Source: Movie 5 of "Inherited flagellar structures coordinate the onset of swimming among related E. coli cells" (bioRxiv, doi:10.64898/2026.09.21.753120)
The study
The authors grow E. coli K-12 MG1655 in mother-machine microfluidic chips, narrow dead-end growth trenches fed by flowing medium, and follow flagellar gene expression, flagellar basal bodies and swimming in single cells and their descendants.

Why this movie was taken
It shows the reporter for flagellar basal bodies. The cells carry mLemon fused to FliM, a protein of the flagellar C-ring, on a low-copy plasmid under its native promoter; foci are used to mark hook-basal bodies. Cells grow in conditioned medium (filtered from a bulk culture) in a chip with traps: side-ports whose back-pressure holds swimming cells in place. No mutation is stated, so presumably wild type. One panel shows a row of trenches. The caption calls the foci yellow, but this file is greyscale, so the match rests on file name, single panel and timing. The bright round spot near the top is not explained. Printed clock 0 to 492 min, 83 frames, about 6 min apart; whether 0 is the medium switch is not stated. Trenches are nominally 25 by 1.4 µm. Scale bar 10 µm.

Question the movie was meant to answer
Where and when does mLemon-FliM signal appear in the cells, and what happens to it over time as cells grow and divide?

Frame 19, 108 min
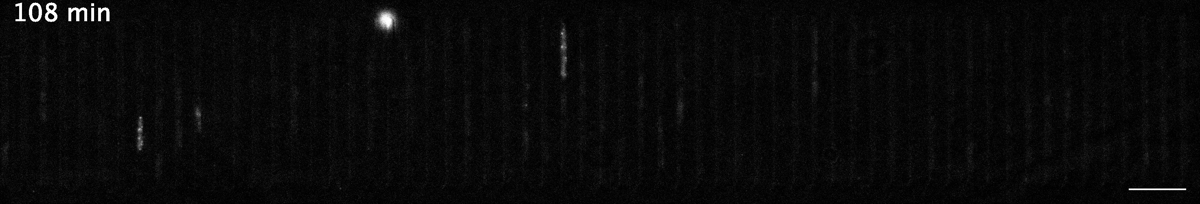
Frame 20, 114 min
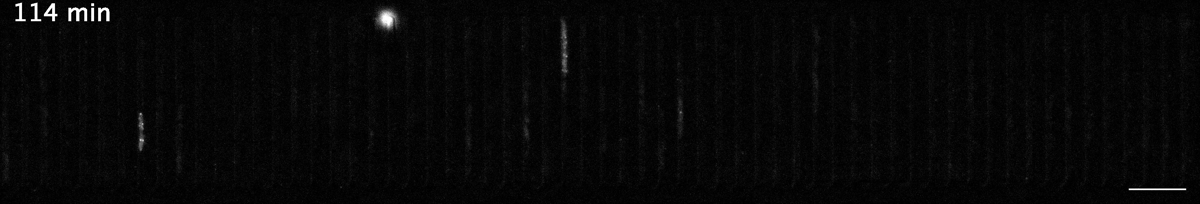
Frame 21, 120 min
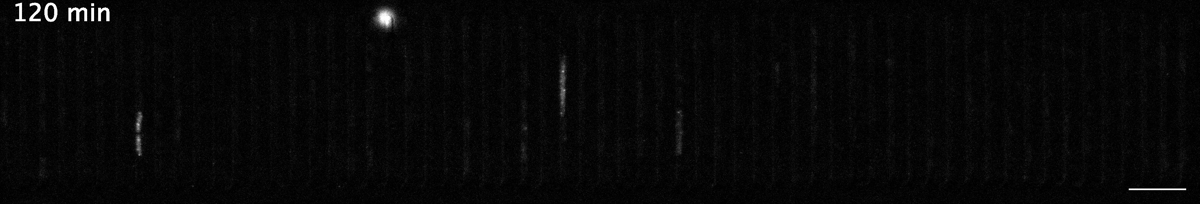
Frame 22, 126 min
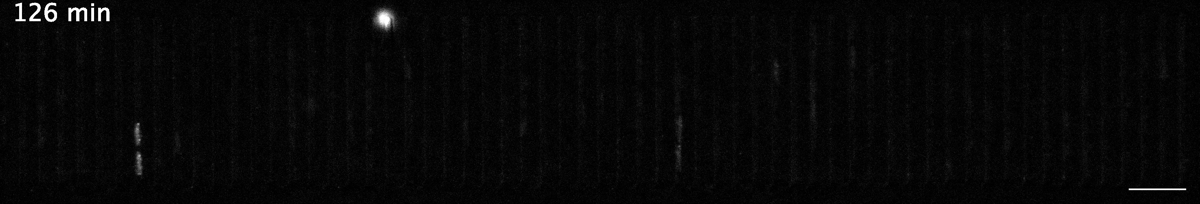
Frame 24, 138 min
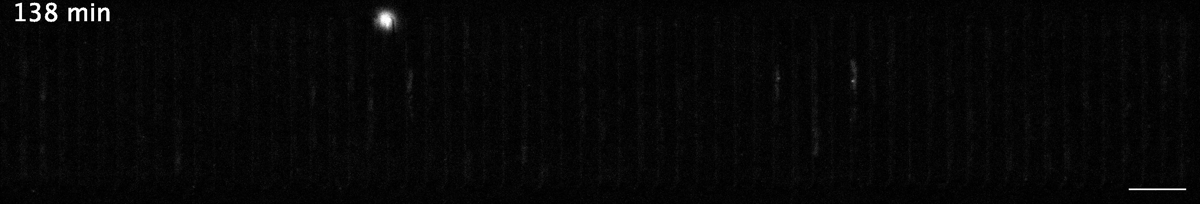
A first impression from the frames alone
An expressing family at the dead end moves out as one column, leaves a void behind it, then the whole file is gone. Seen: between 114 and 120 min the lit stretch moves about 7 µm openward as one unit, while lengthening by well under 1 µm. The space behind it is dark, and FliM-low relatives ahead appear to shift too. At 126 min both the lit cells and the haze of low cells are gone. The notes record similar losses at 234 and 414 min, again with a focus-bearing positive cell deep in the file. Known: growth cannot open a gap behind the innermost cell. Inference: one motile cell near the closed end may push its non-expressing relatives out like a piston. If so, escape would be a file property and low cells would be carried along. Passive flushing through the side-ports is the main alternative.

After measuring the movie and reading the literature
Deep swimmer pushes its whole file out
When a bacterium deep in a dead-end channel probably starts to swim, the cells between it and the opening leave with it, whether or not they have switched on their own flagellar genes; this movie shows one such case, and the source paper already describes the effect.

A bright family at the dead end of one trench slid outward as a block, left a dark space, and vanished with the rest of its file. This is real. Between 114 and 120 min both ends of the lit stretch moved about 7 µm while its length grew 0.35 µm, and the dim edge just ahead moved by the same amount. The space behind was as dark as an empty trench. By 126 min the trench was empty and stayed so. Steady neighbours and a steady bright spot exclude drift, focus and bleaching.

What is not seen is the swimming. This movie has 6 min frames and one reporter, and no tracer or paralysed mutant exists among these movies. Nor does Movie 5 alone make a strict case: 3 of 5 emptied trenches viewed had a lit family first, 2 did not.

Movie 2 is the better test, since it marks every cell as well as Class III expression. Of 23 abrupt losses, 19 followed a Class III-on cell (13 to 23 across thresholds); shuffled reporter traces give a mean of 0.8 and at most 5. In these losses, low cells on the open side were cleared in 14 of 14 and low cells on the closed side stayed in 12 of 14. Neighbouring trenches lost nothing in 100 comparisons. In the other direction, 19 of 36 Class III-on episodes had no large loss, and some filaments are lost without strong signal. So the reader's 'file property' must be narrowed: it covers cells between the swimmer and the opening.

The decisive control is published. In the same strain background and a similar device, about 35% of wild-type lineages left in 20 h, and the paralysed MotA E98K mutant did not leave (PMC13716390). The source paper reports the same for a flagellin mutant. Side-port flushing is therefore unlikely. Trench spacing here (3.40 µm) also resembles the no-trap movies rather than trap Movie 4 (about 11.7 µm), so the 'with traps' caption may not fit this file; Movie 6 has a similar narrow pitch under the same caption, so this stays open.

The source paper states the finding itself: a cell exiting from a deeper position displaces those above it, and exit is defined as displacement of all cells in the channel. Figures 1, S2 and S8 show it.

Verdict: correct observation and a well-supported reading, already in the source paper and close to a second one. Only a modest passenger count is left. Interest is low.

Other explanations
1. Side-port flushing or pressure pulse, ~6%. Against: 0 of 100 neighbour comparisons lost cells (Movie 2); the paralysed mutant does not exit. Also, trench pitch in Movie 5 is 3.40 µm, like no-trap Movies 2 and 3 (10.7 px, bar 31 px, 3.45 µm), whereas trap Movie 4 has 17.5 px with a ~15 px bar, ~11.7 µm. So the 'with traps' caption may not fit this file; Movie 6, captioned with traps, also looks like ~3.4 µm by eye, so this is unsettled. Not tested with tracers.
2. Filament or stiff column lost without motility, ~5%. Seen: M2 x990; M3 x240 and x346. Not obvious here: the lit stretch is ~9 µm, number of cells unresolved.
3. Non-motile loss from dim trenches, cause unknown: x214 and x796 in this movie show emptying can occur without visible FliM. ~3% for this trench.
4. Growth alone, drift, focus, bleaching: <1%; a void behind the innermost cell and steady neighbours exclude them.
5. Each lit cell swimming by itself: not excluded for the lit family.

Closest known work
1. Source preprint 10.64898/2026.09.21.753120, opened. Same: states displacement of outer cells by a deeper exit, and uses it as a readout. Left: no count of passengers found in what I read.
2. PMC13716390 (eLife 2026), opened. Same species, strain background and device type: cells filling one channel 'suddenly leave'; ~35% of wild-type lineages left in 20 h, MotA E98K none. Differs: no statement found of which cell starts the exit or that low cells are carried.
3. PMC7214458 (Nat Commun 2020), opened in passages: single E. coli swim stably along narrow channels; it discards cells not swimming alone, so no file of neighbours.
4. PMC8092623: abstract only; motility in confining channels.

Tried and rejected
- First count in Movie 2 (23 of 27 losses with a positive cell, 1.5% against 0.017% of trench-frames) included clock text at x58 and one event counted twice (x177); replaced by a check with text trenches removed.
- Automatic occupancy in Movie 4 failed (full trenches scored empty for many frames); not used.
- First emptying detector crashed before giving a result.
- File order inside Movie 5: low cells are too dim to segment.
- Strict link between FliM-lit family and emptying in Movie 5: 3 of 5 only, so not claimed.
- Class III as sufficient for exit: 17 of 36 episodes with a large loss, not claimed.

